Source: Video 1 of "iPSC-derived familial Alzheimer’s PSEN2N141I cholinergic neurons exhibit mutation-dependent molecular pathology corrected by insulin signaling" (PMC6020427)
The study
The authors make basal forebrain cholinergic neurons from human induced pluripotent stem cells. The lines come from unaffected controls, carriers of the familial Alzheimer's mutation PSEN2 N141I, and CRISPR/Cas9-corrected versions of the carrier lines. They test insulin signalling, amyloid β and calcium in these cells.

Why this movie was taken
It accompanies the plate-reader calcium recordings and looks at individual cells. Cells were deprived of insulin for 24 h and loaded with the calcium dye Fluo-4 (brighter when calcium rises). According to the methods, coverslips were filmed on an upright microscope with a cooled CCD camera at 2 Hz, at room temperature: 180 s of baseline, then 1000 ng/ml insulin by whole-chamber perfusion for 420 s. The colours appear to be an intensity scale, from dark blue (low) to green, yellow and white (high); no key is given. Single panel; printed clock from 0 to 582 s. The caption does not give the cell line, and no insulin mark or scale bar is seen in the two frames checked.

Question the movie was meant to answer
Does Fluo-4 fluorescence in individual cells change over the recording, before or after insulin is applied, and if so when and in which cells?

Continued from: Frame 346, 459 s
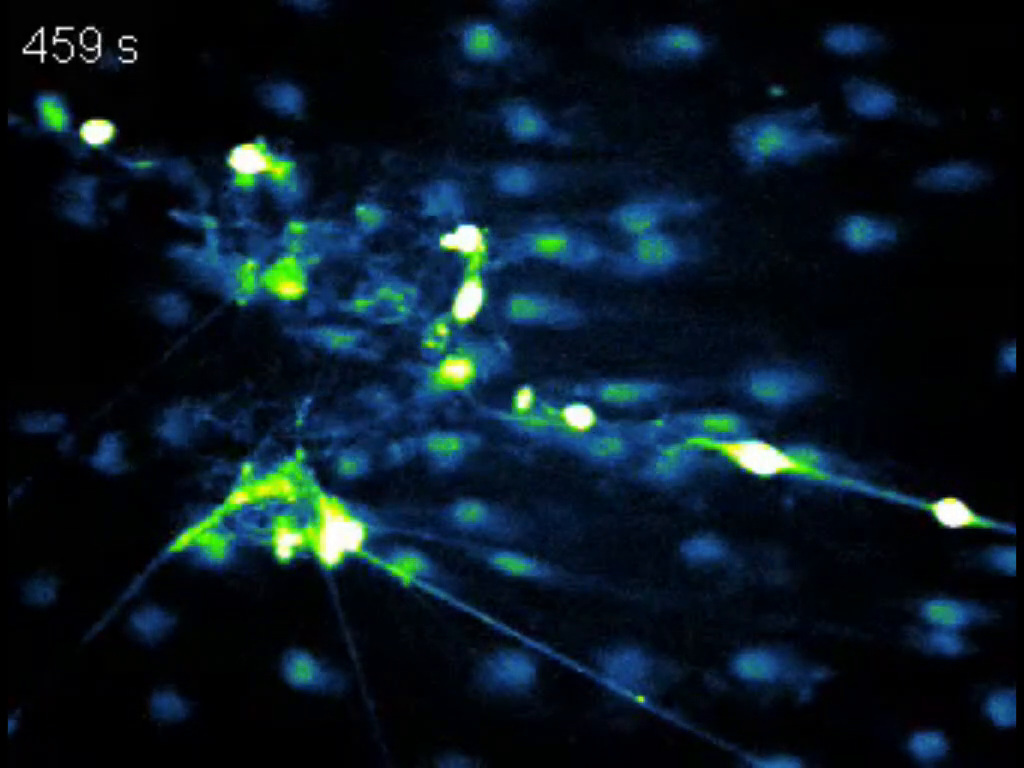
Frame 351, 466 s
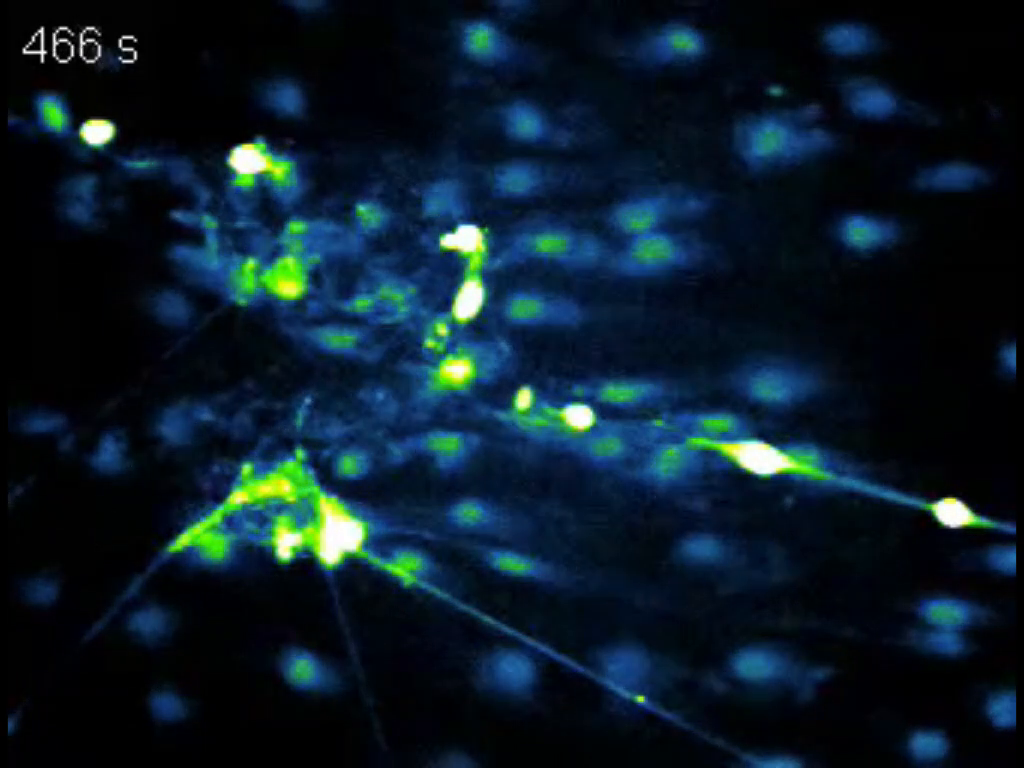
Three separate cells begin calcium rises while most of the culture holds its level. The clearest is a small oval between the lower cluster and the lower chain: its Fluo-4 signal was already creeping up before 459 s and is plainly higher by 466 s. An oval far beyond the upper chain and the upper of a closer pair of ovals beside that chain also start to lift. A climb over many seconds is slower than a single spike and fits store release that builds on itself, as IP3 receptors do when calcium promotes further release; a burst of entry in an immature neuron remains possible.

The cell beside the process of the large spindle-shaped soma lifts only slightly, and the process and soma show no matching change, although the soma is saturated. The oval above the spindle-shaped soma fades a little, continuing the recovery seen at 459 s. The three rising cells are far apart, and no wave runs between them.

Single cells therefore still start independently, nearly five minutes after the scheduled insulin, which is hard to tie to its arrival.

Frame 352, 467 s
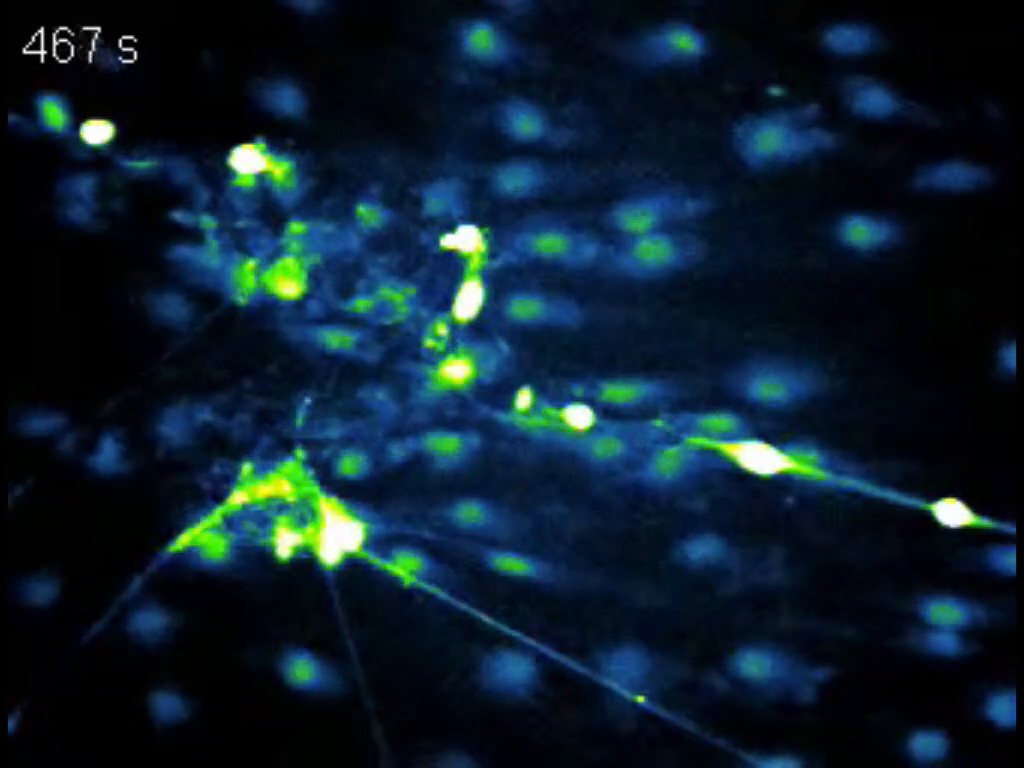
The mid-intensity soma of the upper cluster gives its fastest change so far: within this one second its Fluo-4 signal steps up by about a tenth, after staying almost level for the previous several seconds. So sharp an onset, in a compact neuron-like soma, differs from the slow climbs of the ovals and fits voltage-gated calcium entry during a short burst of firing.

The whole field lifts a little in the same second, gaps included, so part of the step is probably a brief background shift. The soma brightens about twice as much as most other structures of similar intensity, however, so a real rise is likely though not certain. If the lift came partly from out-of-focus processes, it could even be a weak network burst; a flicker of the light is simpler.

The oval between the lower cluster and the lower chain keeps climbing, as do the far oval beyond the upper chain and the upper of the closer pair, so calcium is still entering or being released there faster than it is cleared. One cell beside the spindle-shaped soma's process lifts slightly with the field. Insulin's role is unchanged by this second.

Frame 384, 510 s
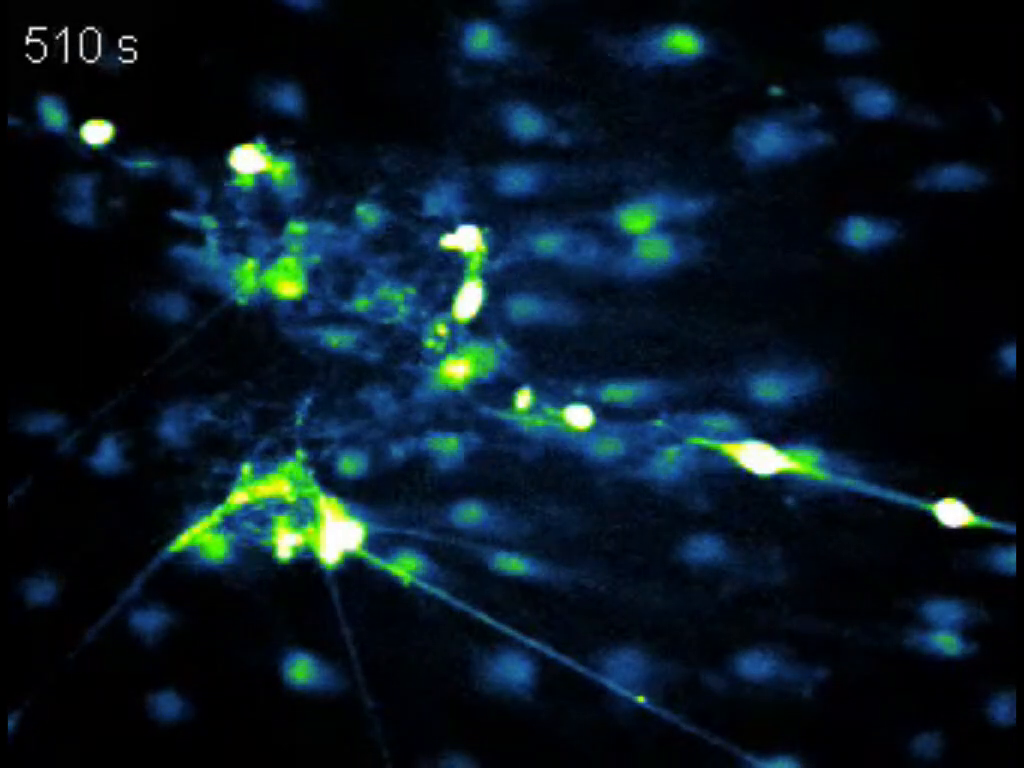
Calcium activity has passed to different cells again. The upper soma's sharp rise decays within about 10 s, as a short burst of firing would, and the general lift fades with it. The oval between the lower cluster and the lower chain peaks near 483 s and has half recovered by about 506 s, a slow transient of about 40 s.

The upper of the closer paired ovals beside the upper chain makes its first clear rise, most of it by about 482 s, and stays high at 510 s. Its lower partner, which had a large transient near 267 s, follows weakly, so the two may share some input. An oval farther out peaks near 494 s and is still raised. The cell touching the lowest bright soma of the upper chain starts at about 495–503 s and is nearly at its peak, and one against the spindle-shaped soma is climbing by 510 s. At the culture's edge, one oval rises as its immediate neighbour fades.

Ovals flanking the upper chain, the broad branched cell and the one next to the outermost bright soma have dimmed. Onsets remain scattered, so independent store release still fits the ovals best. The activity could be spontaneous or insulin-supported.

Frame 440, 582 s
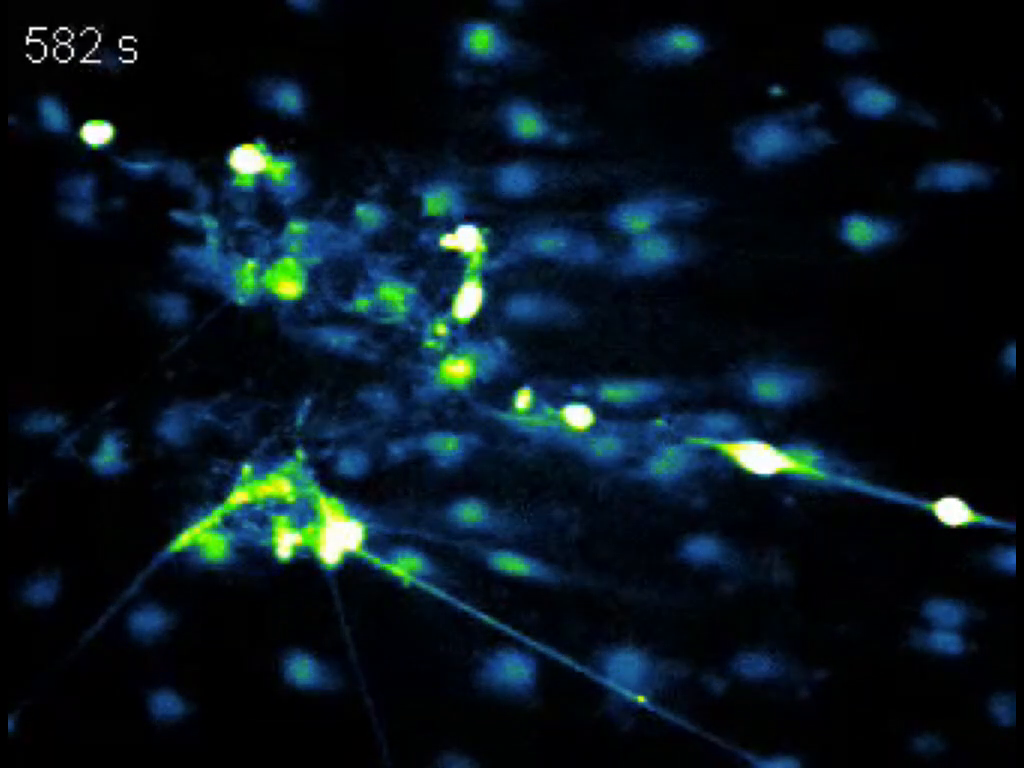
Calcium clearance again ends one group of rises while other cells start up, so the recording closes with the turnover still running. The upper of the closer paired ovals dims from about 522 s and has largely settled by 582 s. The cell touching the chain's lowest bright soma stays raised to about 535 s and then recovers more gradually; the raised edge oval and the oval farther out also fade. Extrusion and ER uptake therefore probably still work in these cells.

An oval beyond the pair brightens to about 550 s. The two neighbouring ovals far beyond the upper chain, active near 413–420 s, rise again more weakly, and the oval above the upper chain, active near 326 s, rises again at 573–582 s. These second rises support repeated, slow store release. Beside the ring-like structure, a compact patch brightens, but not the whole ring, so this may be another cell.

The mid-intensity upper soma remains steady. The chain's lowest bright soma has lost its saturated core and several other bright somata have shrunk slightly, through bleaching, dye loss or lower calcium. Distinct large rises appear only after the scheduled insulin start, but they are scattered over some 400 s and confined to a subset. That is compatible with insulin recruitment; without a vehicle control, flow or spontaneous activity remains possible.

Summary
Cells keep resting calcium low by pumping it out and into the ER; entry through channels or store release raises it. Two populations appear here. Compact, neurite-bearing somata hold strong Fluo-4 signal throughout, many at the top of the scale, while dim ovals, possibly progenitors, glia-like cells or out-of-focus neurons, supply most visible dynamics. From 0 to about 180 s, by protocol insulin-free, the culture is mostly at rest. One oval swells slightly near 40 s, a few drift upward, and a general lift from 58 s, equal in cells and gaps, is probably background. The lower cluster's large soma brightens from about 185 s, and the first clear oval transient peaks at 217 s. Separate rises follow near 267, 298–314 and 326–358 s, lull around 386 s, then rebound at 398–435 s in a partly clustered group. Turnover continues to 582 s, with a few cells rising again. Most rises last 30–60 s and recover, so clearance probably works. No wave crosses the culture. Slow, independent store release fits best, but bursting or channel entry cannot be excluded.

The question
Yes, Fluo-4 changes in individual cells, and distinct large transients begin only after about 180 s. Across more than fifty cells and cell-sized regions, no large transient appears before then and about forty appear afterwards. The clearest are the oval beside the lower cluster (217 s), the oval to the side of the upper chain (267 s), the isolated oval below the lower cluster (350 s), the neighbouring ovals far beyond the upper chain (413–420 s) and the upper of the closer pair (about 508 s). Compact somata respond less: the lower-cluster soma at 200 s, the lowest soma of the upper chain at 426 s, and the upper mid-intensity soma slightly near 237 s. Fully saturated somata cannot be judged. The timing is compatible with insulin, but onsets spread over 400 s, and with no insulin mark, vehicle control or known cell line, spontaneous activity, flow and drift remain possible.

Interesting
Some cells rise repeatedly. The cell next to the outermost bright soma peaks at 319, 415 and 455 s; the oval above the upper chain is high at 326 s and again at 582 s. This could reflect IP3-driven release and refilling. Repetition is sure, mechanism is not; test with store depletion, IP3-receptor block and calcium-free medium.

The upper mid-intensity soma steps up within about a second at 467 s and decays within some 10 s, unlike the slow ovals. It looks like a short burst of firing, but a small general lift coincides, so it is only likely. Test with faster imaging, a less bright setting for the somata, and tetrodotoxin.

The dim ovals supply most of the activity. If they are glia-like or progenitor cells, a whole-well reading may largely report non-neuronal calcium. Their identity is a guess; stain the same field afterwards for neuronal, cholinergic, glial and progenitor markers.

